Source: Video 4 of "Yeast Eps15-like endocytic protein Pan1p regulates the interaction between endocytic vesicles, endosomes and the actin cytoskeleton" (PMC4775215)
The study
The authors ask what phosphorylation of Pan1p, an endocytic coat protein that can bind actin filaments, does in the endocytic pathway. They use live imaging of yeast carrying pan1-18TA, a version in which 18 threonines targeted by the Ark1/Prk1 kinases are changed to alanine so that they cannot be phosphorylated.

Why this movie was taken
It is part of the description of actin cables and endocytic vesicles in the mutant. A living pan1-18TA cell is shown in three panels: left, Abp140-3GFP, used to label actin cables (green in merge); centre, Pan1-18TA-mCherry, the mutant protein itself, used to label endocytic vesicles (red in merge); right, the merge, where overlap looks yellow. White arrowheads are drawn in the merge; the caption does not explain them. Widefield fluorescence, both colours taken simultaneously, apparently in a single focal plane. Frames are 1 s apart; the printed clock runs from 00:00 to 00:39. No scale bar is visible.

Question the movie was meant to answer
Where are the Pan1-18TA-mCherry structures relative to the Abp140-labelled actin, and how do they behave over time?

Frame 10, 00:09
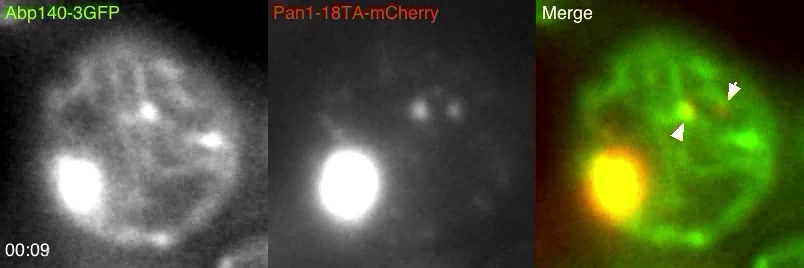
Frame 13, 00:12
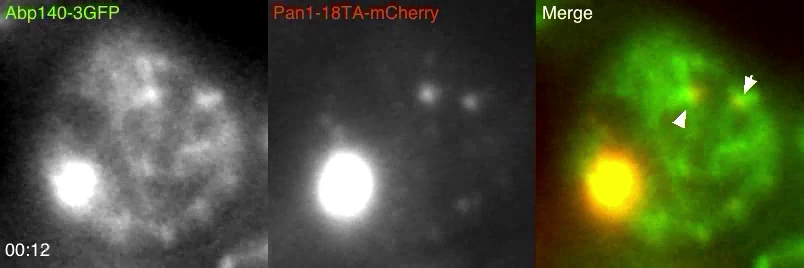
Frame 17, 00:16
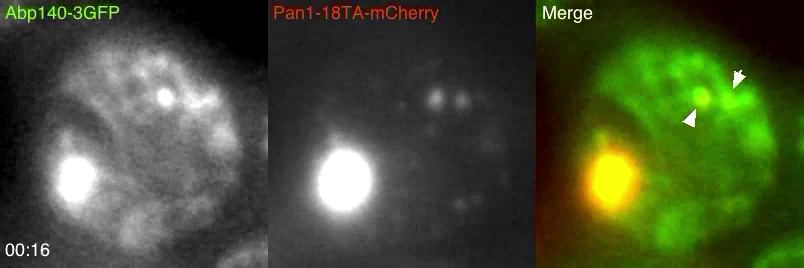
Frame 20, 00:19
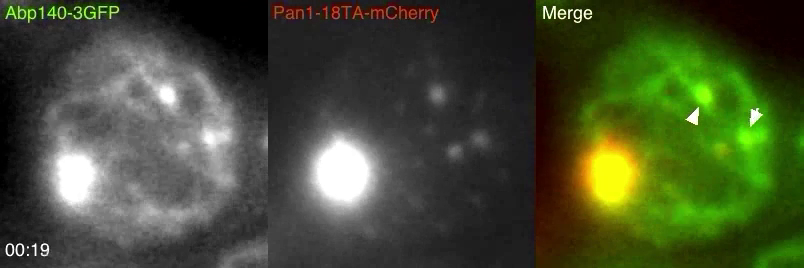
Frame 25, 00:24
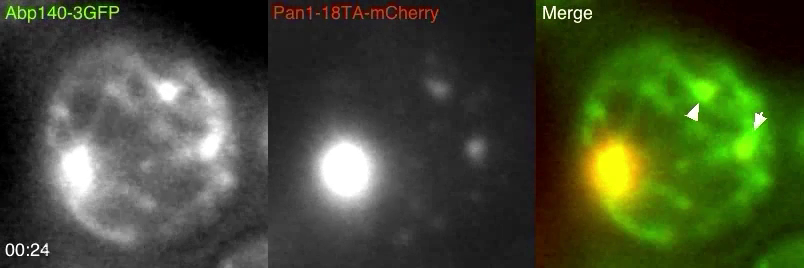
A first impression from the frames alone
Several of the largest steps come when a punctum carries little Abp140, and actin-rich puncta often stay put. The outer punctum is nearly bare at 00:09 and has only faint Abp140 when it jumps between 00:10 and 00:11. The newcomer shifts at 00:17-00:18 with little Abp140. The mass-bound punctum makes a large step by 00:32 with its Abp140 spot no longer overlapping. The inner punctum, with a bright Abp140 spot, is almost stationary from 00:13, and the outer one is still while Abp140 thickens around it at 00:24-00:27. This suggests, as inference, that much of the bound actin acts as an anchor and that movement follows partial release. Hyperactive actin attachment in the mutant would then immobilise vesicles more than it transports them. The actin-rich run at 00:16-00:19 is a clear counterexample, so this is a tendency to be tested.

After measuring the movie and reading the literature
Actin on a spot does not predict jumps
In one mutant yeast cell, the amount of actin on a Pan1 spot did not predict how far it moved next; spots looked bare just after moving, probably because the green and red pictures are about half a second apart.

The tests that would settle the cause, verified exposure timing and faster 3D imaging, cannot be run on this file. The Methods say the colours were captured together, which speaks against my main reading.

Does a Pan1-18TA vesicle jump when it sheds actin? Some bare looks are real: the outer punctum at 00:09, the newcomer at 00:17-00:18, the mass-bound punctum at 00:32. The rule is not there. In one cell, 11 tracks and 123 steps, Abp140 before a step does not predict its size (rho 0.07, p 0.53). A planted rho of -0.3 would be found in 80% of runs, but -0.2 in only 35%. Four of the six largest steps start from actin-rich positions, including two of the cited jumps; one, the newcomer, starts bare.

What is seen is the reverse order: Abp140 is low just AFTER a large step (rho -0.26, p 0.019). Green is brighter half-way back than half-way ahead in 35 of 48 steps, and brighter half-way back than at the red spot in 31 of 48 (p 0.06). Red-green correlation centres about half a frame late at puncta (0.64, interval 0.51-0.77) and with puncta excluded (0.53, 0.13-0.80). Video 5, whose green label is the endosome protein Hse1, does the same (0.61 and 0.50). Three of four Video 6 panels are near zero. Green taken earlier than red explains this best, about 65%. Actin that truly trails the vesicle is the main rival, because tethered endosomes might trail too. Correction rescues some bare looks but not all: newcomer 22 and mass-bound 33 stay poor, and a weak deficit after steps persists (-0.22, p 0.046).

The inner punctum gives the first reader's idea its best support (rho -0.41, p 0.057), but not within either part of the movie. The still outer object at 00:24-00:27 is two coalesced puncta in dense actin.

The source paper shows this same cell in Fig 4E and reports 18TA vesicles staying on cables over 30 s and travelling more than 3 um, against about 4.6 s and 0.4 um in wild type. In its model vesicles are fixed to flowing cables. Strong attachment goes with more transport there. So immobilisation by actin is not supported, within one cell. The useful remainder is a caution: red-only moments in Videos 4 and 5 should be checked for colour timing before being read as lost contact.

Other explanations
1. Actin anchors vesicles and partial release lets them jump (first reader). For: a few bare looks; inner-track trend; newcomer bare before its 22-px step. Against: no preceding-frame relation with power 0.80 at rho -0.3; 4 of the 6 largest steps start green-rich; bareness follows the step. About 6%.

2. Abp140 structure truly trails the moving vesicle (tail or loose attachment). For: Methods claim of simultaneity; no offset in Video 6 panels 1-3; trail vs step slope 0.37 with intercept 1.2 px, rho 0.30, p 0.046; deficit left after correction. Against: same offset with Hse1 in Video 5 and away from puncta. Tethered endosomes might trail too, so the Video 5 test is not decisive. About 17%.

3. Focus loss: red contrast does not track step size (rho 0.00) and red peaks are equal before and after large steps (32.1, 31.7). Motion in z untestable in one plane. About 5%.

4. Identity swaps (outer/newcomer merge at frames 22-24; mass-bound spot uncertain before frame 31): may create some single large steps. About 7% as the main cause.

5. Static channel offset about (1,-2) px: real, small, corrected in checks.

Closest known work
Nearest, opened: PMC4775215 (the source): same cell and molecules; 18TA vesicles stay on cables >30 s and travel >3 um. Different: no step-versus-Abp140 analysis. PMC8628263 (opened in part): same group; removing Pan1 and Ent1 actin-binding domains additively suppresses the accumulation caused by Pan1-18TA; no step analysis in the passages read. Huckaba et al. 2004 known only through the source text: vesicles are fixed on cables and move with their flow. PMC6078453 only as a search abstract. Left as new: only a caution about green-red timing in Videos 4 and 5; no new biology.

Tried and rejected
Preceding contrast, raw green, background green and red brightness as predictors: none within tracks. Lag scans on auto-tracks in Video 6 gave -0.6 to +0.4 with wide intervals for short noisy steps, and the main-movie auto-track scan gave 0.4 with CI -1.0 to 0.8, so cross-correlation was preferred. Video 5 track scan gave 0.6 (0.4-0.8) at one threshold and 0.6 (-0.2 to 0.8) at the other. Video 6 panel 0 is shifted (1.93 at puncta, 0.79 elsewhere) with correlation still rising at k+2, so not interpretable. Duplicated frames: none in Videos 4 and 5. Merge panels use the same-numbered frames. Acute latrunculin, 3D and faster imaging: not available.

